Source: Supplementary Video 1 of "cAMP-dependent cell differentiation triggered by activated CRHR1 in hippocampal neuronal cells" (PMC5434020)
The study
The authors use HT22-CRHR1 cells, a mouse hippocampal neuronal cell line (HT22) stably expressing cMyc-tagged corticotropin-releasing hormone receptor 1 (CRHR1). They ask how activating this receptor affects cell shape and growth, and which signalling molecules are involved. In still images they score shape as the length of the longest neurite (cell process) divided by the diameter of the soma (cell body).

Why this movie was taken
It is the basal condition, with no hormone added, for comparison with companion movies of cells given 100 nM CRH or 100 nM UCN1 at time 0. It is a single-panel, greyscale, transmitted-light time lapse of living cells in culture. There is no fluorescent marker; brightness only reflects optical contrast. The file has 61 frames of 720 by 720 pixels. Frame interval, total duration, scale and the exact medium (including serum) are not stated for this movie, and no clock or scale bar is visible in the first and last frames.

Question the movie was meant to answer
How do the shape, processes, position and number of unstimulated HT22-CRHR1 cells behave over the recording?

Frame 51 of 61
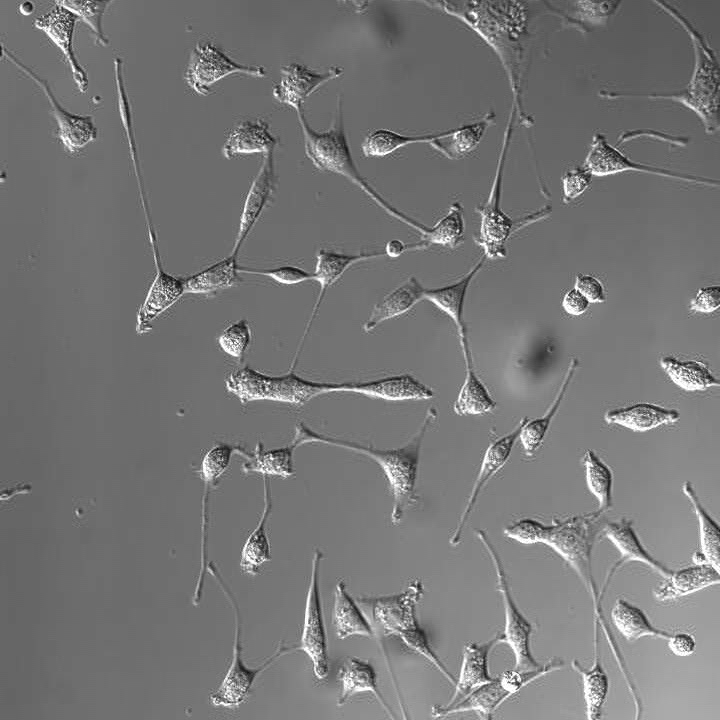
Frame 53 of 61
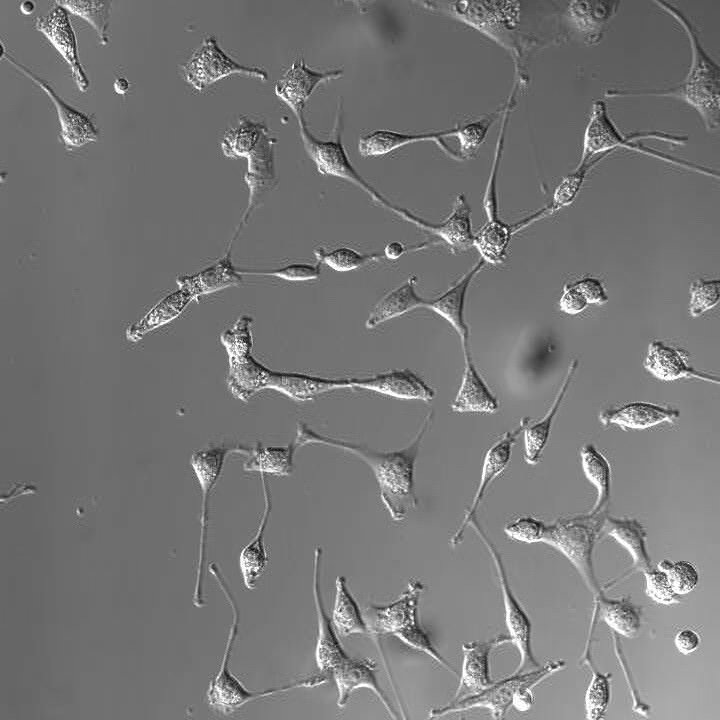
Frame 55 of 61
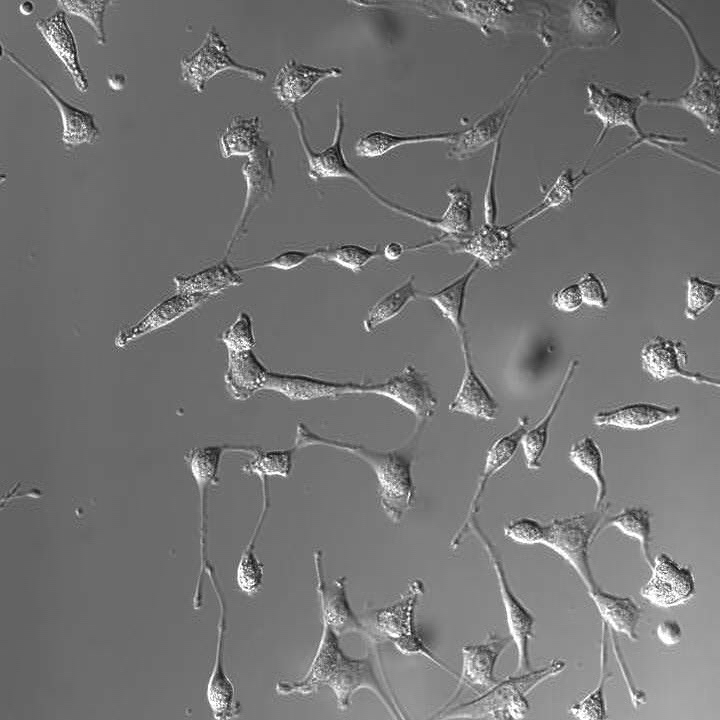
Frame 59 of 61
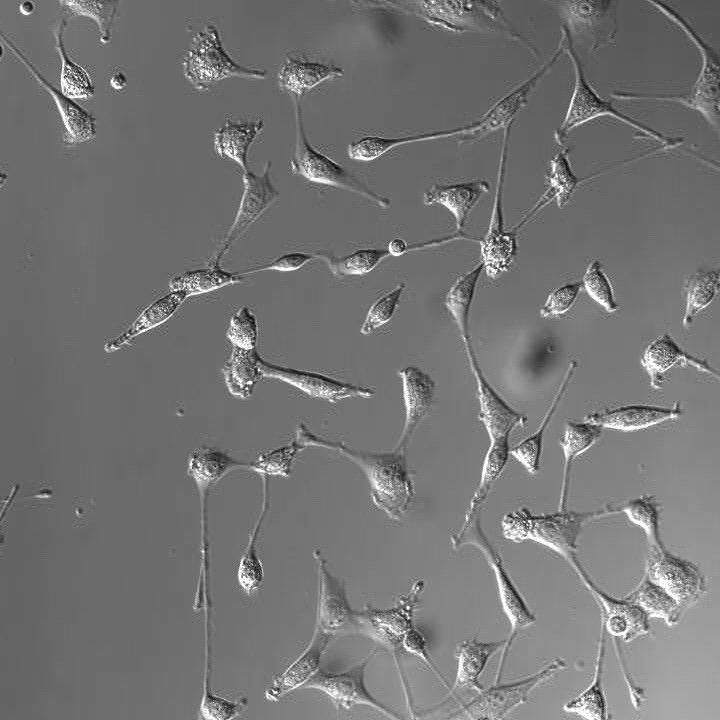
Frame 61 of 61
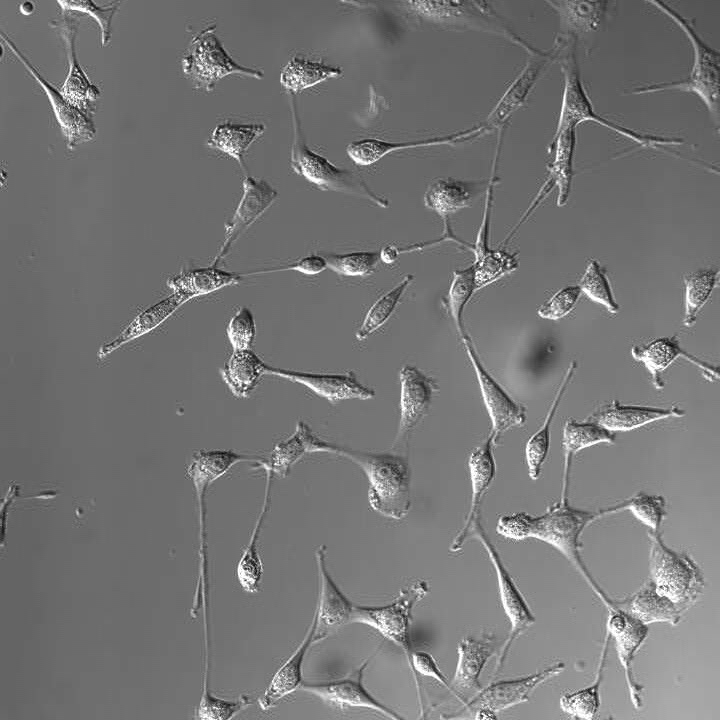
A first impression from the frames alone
The long-lived smooth sphere may be taken into its neighbour. Seen: the sphere stays single from about frame 37, held at a neighbour's process tip until frame 52. It is then free, goes out of focus at frame 55, and by frames 57, 59 and 61 appears as a ringed disc inside that neighbour's outline. It looks smaller than the mitotic sphere at frame 47. Known: cells can engulf fragments or whole cells by phagocytosis or entosis. Inference: prolonged tethering followed by uptake is possible. My notes treated this only as resettling on top.

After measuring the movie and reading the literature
A loose round cell lands on its neighbour
In one event, a small cell stayed round for about seven hours, came loose and landed at the edge of what is probably the neighbour that had been touching it; the movie cannot show whether it was swallowed, and resting on the neighbour is more likely.

Was a long-lived round cell swallowed by its neighbour at the end of the basal movie? The decisive test, inside versus on top, cannot be run: there is no focus stack, no membrane label and only 100 min after landing. What follows is one event.

The round cell is real. It was a small spread cell at frames 24-33, rounded by about 34, and kept a fitted radius of 10-11 px in 22 of 22 frames to 55, about seven hours. It is therefore a whole cell, and its small size beside dividing spheres (about 14 px) predates contact with the neighbour's body at 56. It never divided.

The neighbour touched it at 34-37, may have lost it at 38-40, and held it at a process tip at 41-52. At 55 the round cell blurred and shifted while the image as a whole stayed sharp: it had lifted. At 56 it was on what is probably the same neighbour, one frame earlier than first noted. By eye it straddles the edge in 5 of 6 frames and looks enclosed in 1 of 6. The disc is not the host nucleus: the track is continuous and a separate nucleus-like area is visible at 59.

A ring within an outline is weak evidence. In the same movie a round particle looks enclosed at 39-40 and is at the edge, then on a thin process, from 42. In 2 of 2 other movies round cells overlap neighbours: in Video 3 one blebs and floats off; in Video 2 at least some divide and spread. Uptake was shown in none. Settling on or against the neighbour is the simplest account.

Several measurements lean the other way. After landing, rim radius drifts from 9.75 to 8 px, shading weakens, and fitted radius falls in most frames, while the particle showed no such change where its fit worked. Two fits disagree about the last frame (8.5 against 11.5 px), so an apparent recovery of shading there is not reliable. An exposed-rim test failed on the free sphere and the Video 3 sphere could not be fitted. Shrinkage, flattening, partial cover or host texture could each explain the change.

The passages and figures opened in the paper (Figs 2-5, Supplementary Fig. 2) do not show it. Gathering of corpses by astrocyte processes is published with proof of uptake; entosis in attached cells has a vacuole and crescent nucleus, not seen here. Landing is seen; cause and uptake are untested. A focus stack or membrane-impermeant dye would decide.

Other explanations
1. Partial or complete uptake (corpse engulfment or entosis), about 20%. For: contact or near contact for about 6 h, return to probably the same neighbour, smaller rim, disc within the outline in 1 frame. Against: no crescent host nucleus or clear vacuole, no earlier full enclosure, only 100 min of follow-up.
2. Reattachment and early respreading beside or under the neighbour, about 13%. For: contour less ideal at 58-61; other round cells here respread. Against: no protrusion seen after 7 h round.
3. Host nucleus, different object, focus or compression artefact, about 2%. Against: continuous track over six frames and a separate nucleus-like area.

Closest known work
Nearest: PMC3312890 (opened at passages): astrocyte processes attach to dead neural cells and gather them to the cell body, with engulfment shown by electron and confocal microscopy. Same: tether, then round cell at the cell body. Different: astrocytes, injury model, proof of uptake. Its authors say time lapse could not determine whether all corpses were inside. Left as new: only an unproven single example in a hippocampal line.
PMC5624876 (opened at passages): entosis in attached A431 and MCF7 cells, with vacuole and crescent host nucleus; 4 of 13 inner cells exited. Those marks are absent here.
PMC5505699 (opened at passages): mitotic rounding drives entosis in epithelial cells; here the sphere does not divide.
PMC9816111 (abstract only): entosis-like process in Pals1 mutant mice.
HT22 engulfment searches found no report.

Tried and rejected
- Exposed-rim pixel test: 0-7% even on the free sphere, so it failed its control.
- Video 3 sphere as an on-top size control: correlation 0.53-0.61 and radius 13-22 px, unusable in both tries.
- Optical thickness inversion: streaked and clipped at 255.
- Automatic sphere search: mostly small false hits, target not one long track; three-movie run empty.
- Particle fit: wrong start points; repeated in a check, failing at 36-38 and 44-46.
- Stage-shift estimate: unreliable, cells crossed the region.

